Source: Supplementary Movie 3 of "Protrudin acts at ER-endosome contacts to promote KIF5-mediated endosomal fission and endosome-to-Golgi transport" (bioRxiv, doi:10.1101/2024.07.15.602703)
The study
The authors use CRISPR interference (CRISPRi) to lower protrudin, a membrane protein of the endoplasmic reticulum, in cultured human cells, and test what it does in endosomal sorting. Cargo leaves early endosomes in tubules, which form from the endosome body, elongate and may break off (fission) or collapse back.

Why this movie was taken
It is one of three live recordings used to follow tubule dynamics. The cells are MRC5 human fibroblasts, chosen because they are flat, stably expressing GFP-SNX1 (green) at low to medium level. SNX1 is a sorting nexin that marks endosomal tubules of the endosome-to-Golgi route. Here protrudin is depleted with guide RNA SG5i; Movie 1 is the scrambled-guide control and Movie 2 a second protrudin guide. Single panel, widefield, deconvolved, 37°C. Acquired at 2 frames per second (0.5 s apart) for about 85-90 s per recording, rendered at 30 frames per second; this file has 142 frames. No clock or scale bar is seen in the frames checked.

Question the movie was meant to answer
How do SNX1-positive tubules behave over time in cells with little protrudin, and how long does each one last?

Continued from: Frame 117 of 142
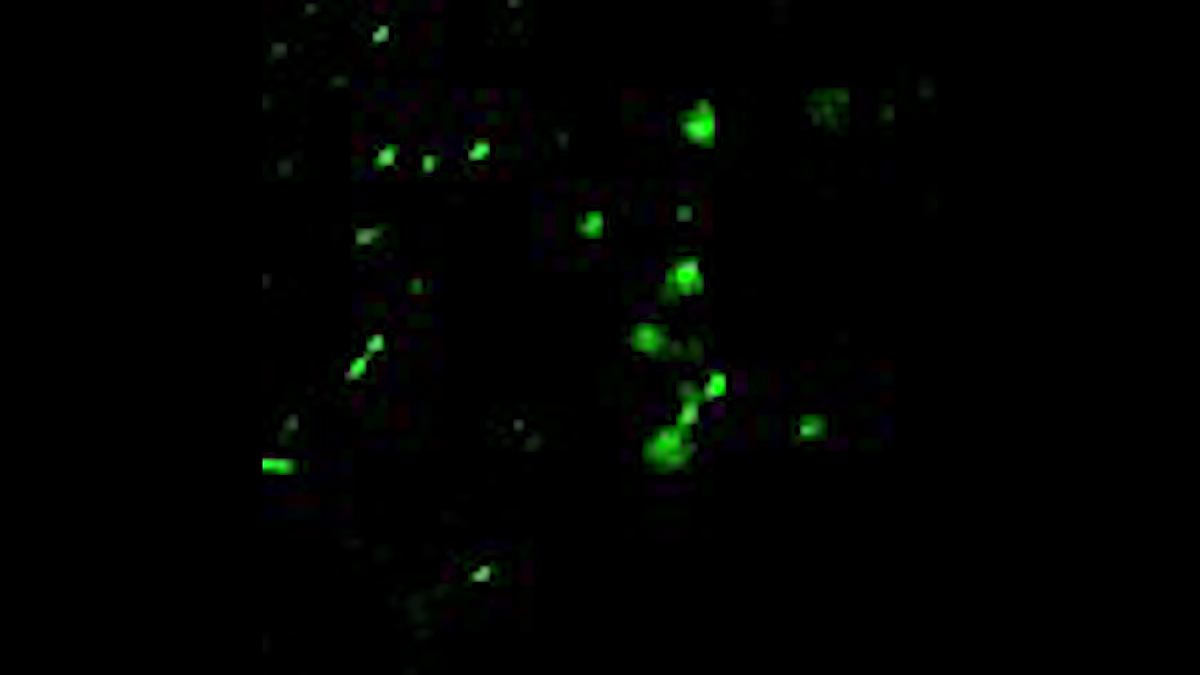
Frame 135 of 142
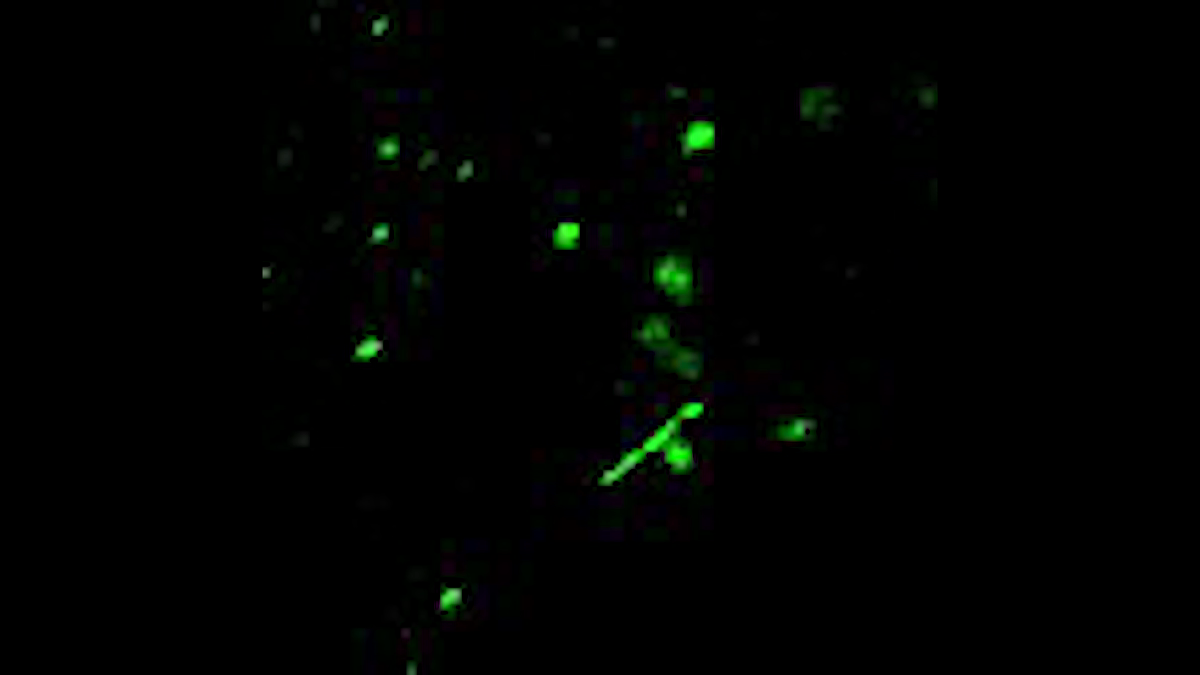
The endosomes near the foot of the chain build a second long SNX1 tubule, persisting at least 9 s without a clear break. The short strand seen before straightens against the large endosome within about 2 s, and its outer end emerges beyond that body by about 3 to 4 s. The tip then advances steadily along a straight path, as motor pulling along a microtubule would predict, and slows over the last 2 s. Behind it, the bright upper endosome stretches toward the tubule, and a faint SNX1 link fills the gap until the two look continuous by about 7.5 s. Coating of a hidden neck, fusion or alignment on one track could explain this. The large endosome becomes compact against the shaft, perhaps donating membrane, though a focus change is possible. My handover reading now looks less likely than a new tubule, but its parent remains uncertain.

The upper group's lobed tubule refills its bridge within 1.5 s, then shortens into one compact body by 6 s: another constriction that ended in collapse. Persistence and retraction fit inefficient fission after protrudin loss, but still need the control.

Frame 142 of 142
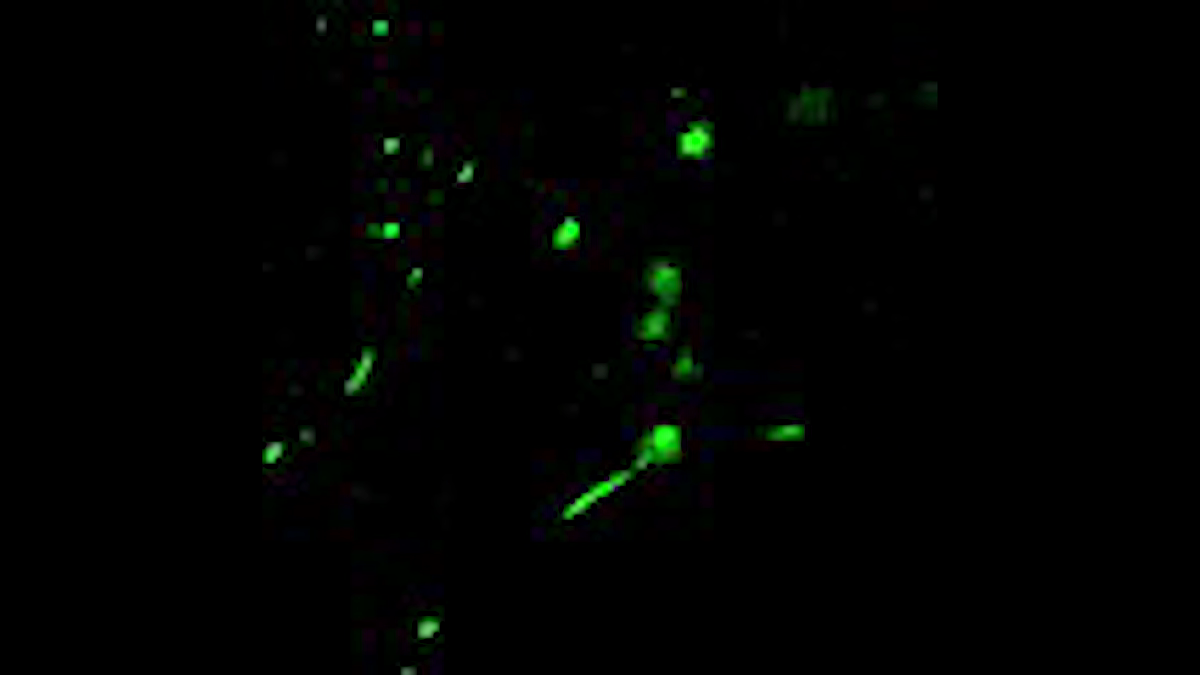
The large endosome near the chain's foot now looks like the parent of the second long tubule, which is at least 12.5 s old and still growing as the recording ends. For about 2 s the outer tip barely moves while the opposite end thins. That end is then drawn into the endosome, which becomes bright and compact. Over the last second the tip surges outward again, as renewed motor pull would predict. SNX1 thins at the neck in the final frame, perhaps constriction before fission, but a faint link remains. My reading that the upper bright endosome joined the shaft now fits better as membrane later absorbed by this body, by fusion or reabsorption.

In the chain, two lobes lose their bridge within a second and stay apart for at least 2.5 s: candidate fission, or neighbours parting. The upper group's compact body abruptly restretches into a tubule in the last half-second.

Here, then, SNX1 tubules range from about a second to over 20 s, and the clearest long one ended by retraction. That fits inefficient fission after protrudin loss, but only the control can show that lifetimes are longer.

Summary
Early endosomes in this protrudin-depleted fibroblast sort cargo into SNX1-coated tubules. From other work, SNX1 bends membrane, motors elongate it along microtubules, and spastin at ER contacts helps cut it [PMC5412567]. Here most extensions were stubs lasting about one to a few seconds, then retracting or possibly releasing carriers.

The largest endosome apparently made the clearest long tubule. It appeared by about 5 s and grew straight until about 18 s, its tip slowing by about a third partway while its neck dimmed and regained SNX1. Tubule and body then shifted together along its track. It lost about a quarter of its length abruptly near 23 s, by breakage or recoil, and from about 24.5 s drew back into a body that brightened by 27.5 s. In the upper group, an elongated endosome straightened into a tubule near 33 s, thinned and refilled its middle by 38 s, and travelled whole with no visible parent. It recoiled near 52 s, re-extended as it ran on, and was compact by 64 s. From about 58 s a second long tubule formed near the chain's foot and was still growing at 70.5 s. Meanwhile endosomes ran, paused and reversed, as motor transport predicts.

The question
The movie answers this partly. SNX1 tubules elongate, persist, travel, retract and perhaps break, lasting from about 1 s to about 22 s for the longest complete example (frames 11–56). The tubule at the end lasted at least 12.5 s (frames 117–142), a minimum because recording stopped. These times assume 0.5 s per frame; a recording of 85–90 s would make them about a fifth longer. Frames 52–56 best show an ending by retraction. Candidate fissions (frames 46–47, 58–61, 86–90, 136–142) remain uncertain, because faint necks and focus changes can mimic breaks, and the total signal falls by nearly half, so late, dim stubs may be missed.

In the matching recordings, the control (Movie 1) shows no extension even a quarter as long on screen as the longest here; one short tubule breaks near its base after about 10 s, yet a stubby tubulated body persists about 20 s. The other depleted cell (Movie 2) holds one long tubule about 40 s before it breaks at its base. The contrast in length fits inefficient fission after protrudin loss, but one cell each cannot show that lifetimes are increased. In this cell type, spastin loss lengthens tubule duration, with fewer breaks at the base and more collapse or breakage elsewhere [PMC5412567]; the long tubule's abrupt shortening and retraction resemble that pattern.

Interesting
First, SNX1 thins at the neck and then refills it (frames 29–33), and the neck is thin again in frame 142. Coat assembly may lag behind membrane pulling; moderately sure of the dimming, less of its cause. A membrane or cargo label with SNX1, imaged in fast volumes, would separate this from defocus.

Second, narrowed, two-lobed endosomes repeatedly refill their bridges instead of separating. Two then shortened (frames 52–65 and 117–129), while one stayed a long tubule (frames 72–92). Constriction may be reversible when a final cutting step fails. I am fairly sure of the pattern, unsure that it depends on protrudin. Counting outcomes in control, depleted and rescued cells, with ER and spastin labelled, would test it.

Third, both long tubules and the travelling one point in nearly the same direction, within about 15 degrees, suggesting similarly oriented microtubules or a preferred motor. Dynein is a candidate, because SNX1's partners SNX5 and SNX6 bind its activator dynactin [PMC2714578]. Three cases make this tentative. Labelling microtubules and their plus ends, then acutely inhibiting dynein or kinesin-1, would show which motor pulls and whether losing it triggers retraction.

